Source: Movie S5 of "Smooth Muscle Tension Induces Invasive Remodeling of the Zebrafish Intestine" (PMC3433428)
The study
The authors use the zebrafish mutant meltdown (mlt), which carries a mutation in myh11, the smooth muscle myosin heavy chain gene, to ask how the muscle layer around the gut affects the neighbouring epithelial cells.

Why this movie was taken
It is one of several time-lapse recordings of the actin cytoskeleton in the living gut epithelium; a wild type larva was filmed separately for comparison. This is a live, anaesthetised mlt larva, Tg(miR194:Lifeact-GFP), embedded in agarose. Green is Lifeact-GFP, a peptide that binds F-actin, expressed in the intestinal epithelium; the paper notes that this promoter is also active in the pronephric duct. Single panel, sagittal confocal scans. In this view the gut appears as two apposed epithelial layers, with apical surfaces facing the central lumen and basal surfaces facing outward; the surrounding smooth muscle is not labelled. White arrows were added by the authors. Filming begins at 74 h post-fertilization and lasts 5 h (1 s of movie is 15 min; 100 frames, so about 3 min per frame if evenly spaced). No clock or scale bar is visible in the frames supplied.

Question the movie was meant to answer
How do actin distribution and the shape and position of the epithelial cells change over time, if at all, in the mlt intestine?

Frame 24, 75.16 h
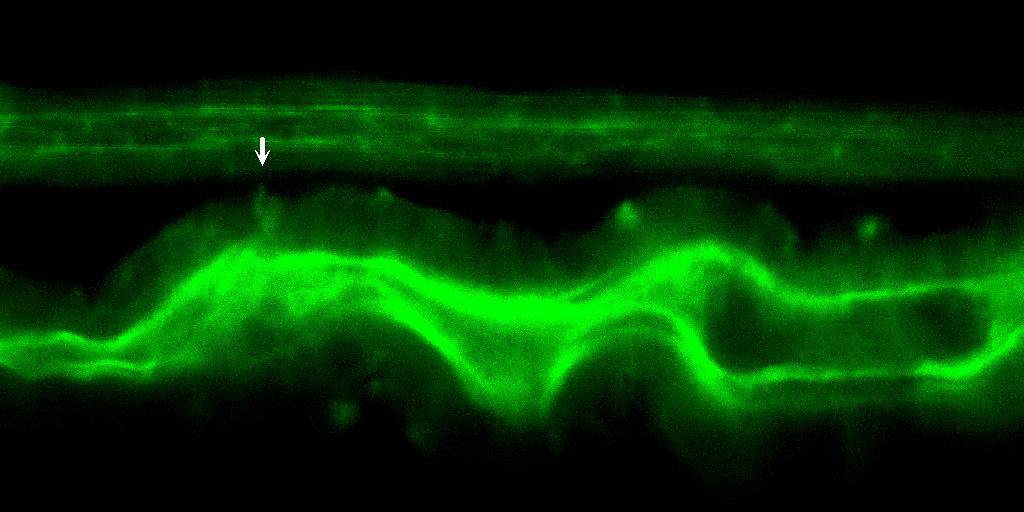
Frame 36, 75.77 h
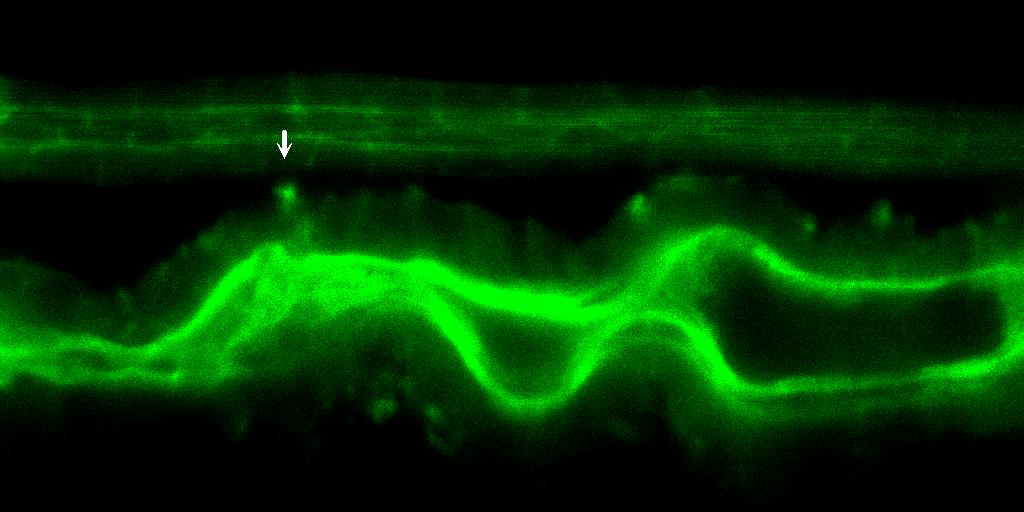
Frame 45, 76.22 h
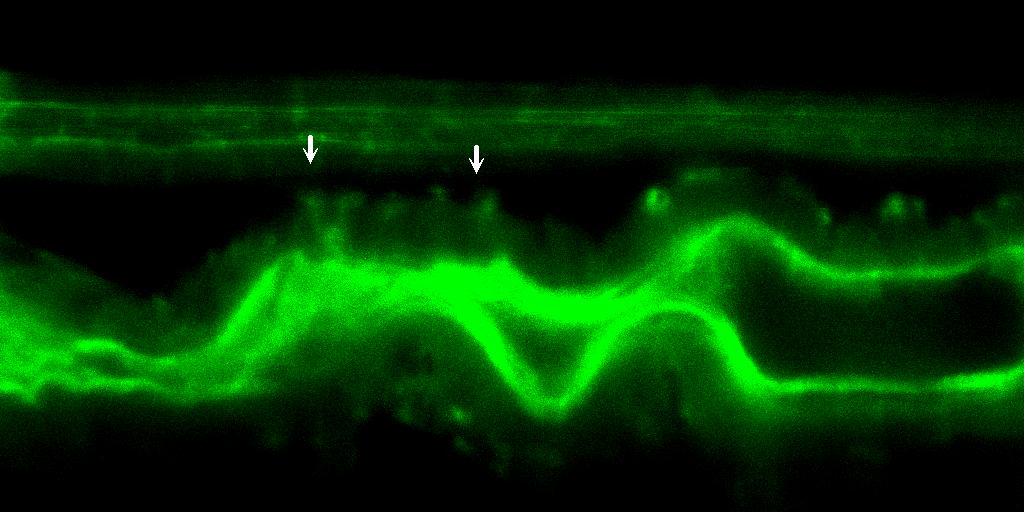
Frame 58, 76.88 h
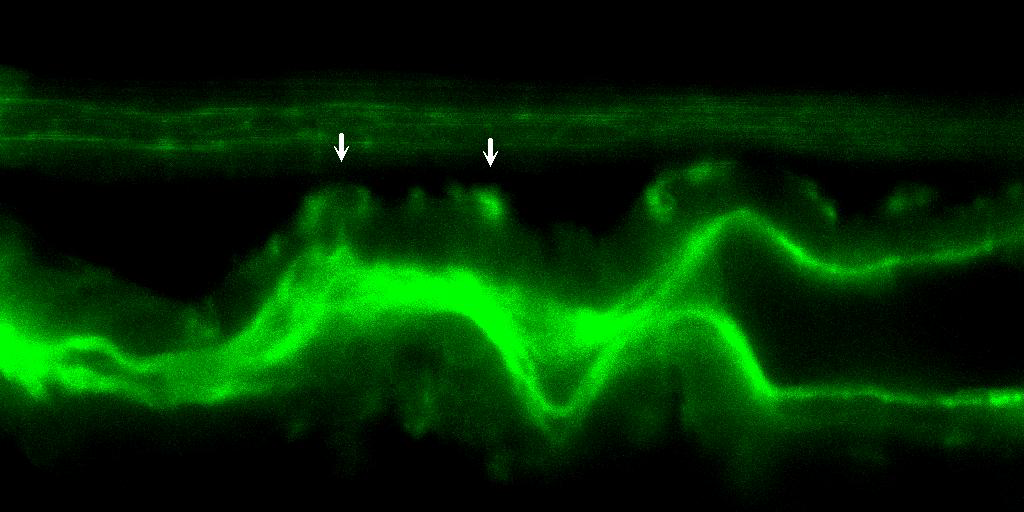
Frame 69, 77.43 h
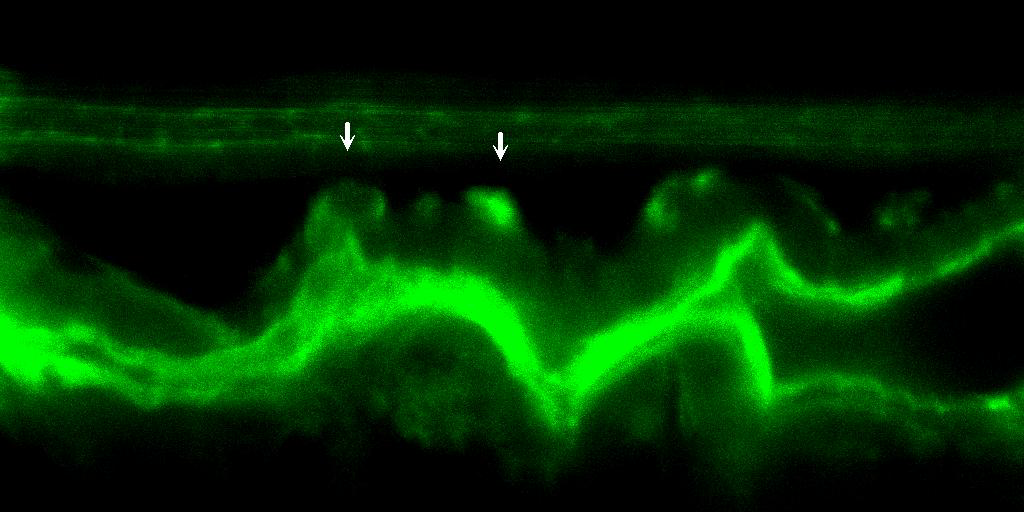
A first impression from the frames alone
One basal site passes from thin column to bright knob, to diverging arms, to a broad capped dome. Frames show a column reaching the basal edge near 75.1 h, a bright knob by 75.4 h, dimming from about 75.8 h, two arms by about 76.1 h and a rounded dome with a basal cap from about 76.7 h. Inference: a narrow invadopodium-like protrusion may open or weaken a site through which the cell or its neighbours then bulge, making the protrusion and the bulge successive stages of one process. The knob disperses before the dome forms, so the dome is not simply an enlarged knob.

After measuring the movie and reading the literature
Actin knob precedes the bulge beside it
At one site in a mutant zebrafish gut, a small actin-rich knob on the outer face of the gut lining fades as a second actin-rich strand appears beside it, and the tissue between them then bulges outward, an order of events the authors already present as protrusions preceding cell invasion.

In this mutant the gut lining forms actin-rich spots on its outer, basal face and later bulges outward. The first reader described one site passing from column to knob, two arms and dome. At this one site the pixels support that order. A streak is present from the first frame and crosses the basal edge near frame 23. The knob peaks at frame 31 and has lost about 60% of its brightness by frame 46, while the neighbouring pronephric duct is unchanged, so bleaching is not the cause. At frame 41 a second strand appears to its right from a shared apical root. The knob's track continues as the left arm, the arms separate from 30 to 81 pixels by frame 88, and from frames 52-58 the surface between them rounds up.

Corrections are needed. The dome forms between the old knob and the newer strand, so the knob marks a shoulder. The left arm re-brightens at frames 58-61, so the knob's actin does not simply disperse. Much of the dome's prominence comes from the left flank, which retreats about 100 pixels while the dome top moves about 15. The apical band under the dome is about 34 pixels higher at frame 88 than at 52, though that measure was unreliable earlier. A fold of several cells under compression is therefore a serious contributor, consistent with the tonic muscle contraction in Figure 6. Force was not measured.

I inspected seven sites with spots in three mutant movies. The full order was clear at two, here and in Movie S4; partial at three; and not followed at two, where the knob persisted. Bulges without spots were not counted, so a necessary link is untested. The one wild type movie showed neither knobs nor domes.

That protrusion and bulge are successive stages is the authors' own claim. The Movie S5 legend says protrusions frequently precede invasive lesions, and the arrow followed here is theirs. Figure 2C prints one knob, then two structures, then an invading cell between them, apparently from the Movie S4 site. Fixed sections place protrusions at laminin gaps. Invadopodia opening a breach that a larger protrusion widens is established in the worm anchor cell.

Without matrix or membrane labels, this movie cannot show that the knob opened the matrix, that one cell made both structures, or that the knob caused the dome. What is left as new is descriptive detail at one site. The observation is real, and its meaning is already in the source paper.

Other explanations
1. Mechanical folding contributes substantially to the doming (about 50%; compatible with the best reading). For: left flank retreats about 100 px while the dome top moves about 15; apical band is about 34 px higher at frame 88 than at 52; tonic smooth muscle contraction is in Figure 6. Against: right edge hardly retreats (about 10 px); a narrow dome arose where a spot had been. Force is untested.
2. Different cells make the knob and the dome, the knob marking only a border (about 40%). For: dome lies between the arms. Against: shared apical root, frames 41-45. Untestable here.
3. Focus or lateral drift brings new cells into the plane (about 15%; more for the sudden right-arm brightening at frame 46). For: single plane, rightward shift. Against: continuous track; similar order in Movie S4.
4. Bleaching or display scaling (under 3%): knob 238 to 94 over frames 31-46 while the duct is 58 and 59.
5. Cell division or apoptotic extrusion (about 7%): no daughters or fragments seen, but no nuclear label.

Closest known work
Nearest: PMC3433428 (the source, opened). Same tissue, same claim, same kind of sequence in Figure 2C. Left as new: only the description of dimming, the V-shaped stage and the knob's shoulder position, at this one site.
PMC4713207 (opened): C. elegans anchor cell; dynamic invadopodia breach the basement membrane, then one large protrusion forms at the breach, widens it and shuts down further invadopodia. Same two-stage logic, shown with matrix and cell labels; differs in organism, single specialised cell, and protrusion at rather than beside the breach.
PMC4892660 (opened): mlt/S237Y compound mutants have Lifeact-GFP protrusions at basement membrane gaps several hours before invasion; no site-resolved sequence in the passages read.
PMC9498339 (not opened, abstract): spheroids perforate basement membrane and holes expand during invasion.
PMC10605924 (not opened, abstract): long protrusions through basement membrane.

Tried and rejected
Two automatic edge traces failed, because the gap was searched at the wrong height and the arrow mask interfered; redone in a check. The first peak list is discarded. One script failed, repaired in a check. Basal peaks per frame, every ninth frame: wild type S6 0-3 per side, mlt S5 3-10, S4 3-9, S3 1-8; the detector finds spots in mutants, but ranges overlap for S3 and display gain was not matched between movies. Not testable: matrix loss, cell identity, and the frequency of domes without knobs.

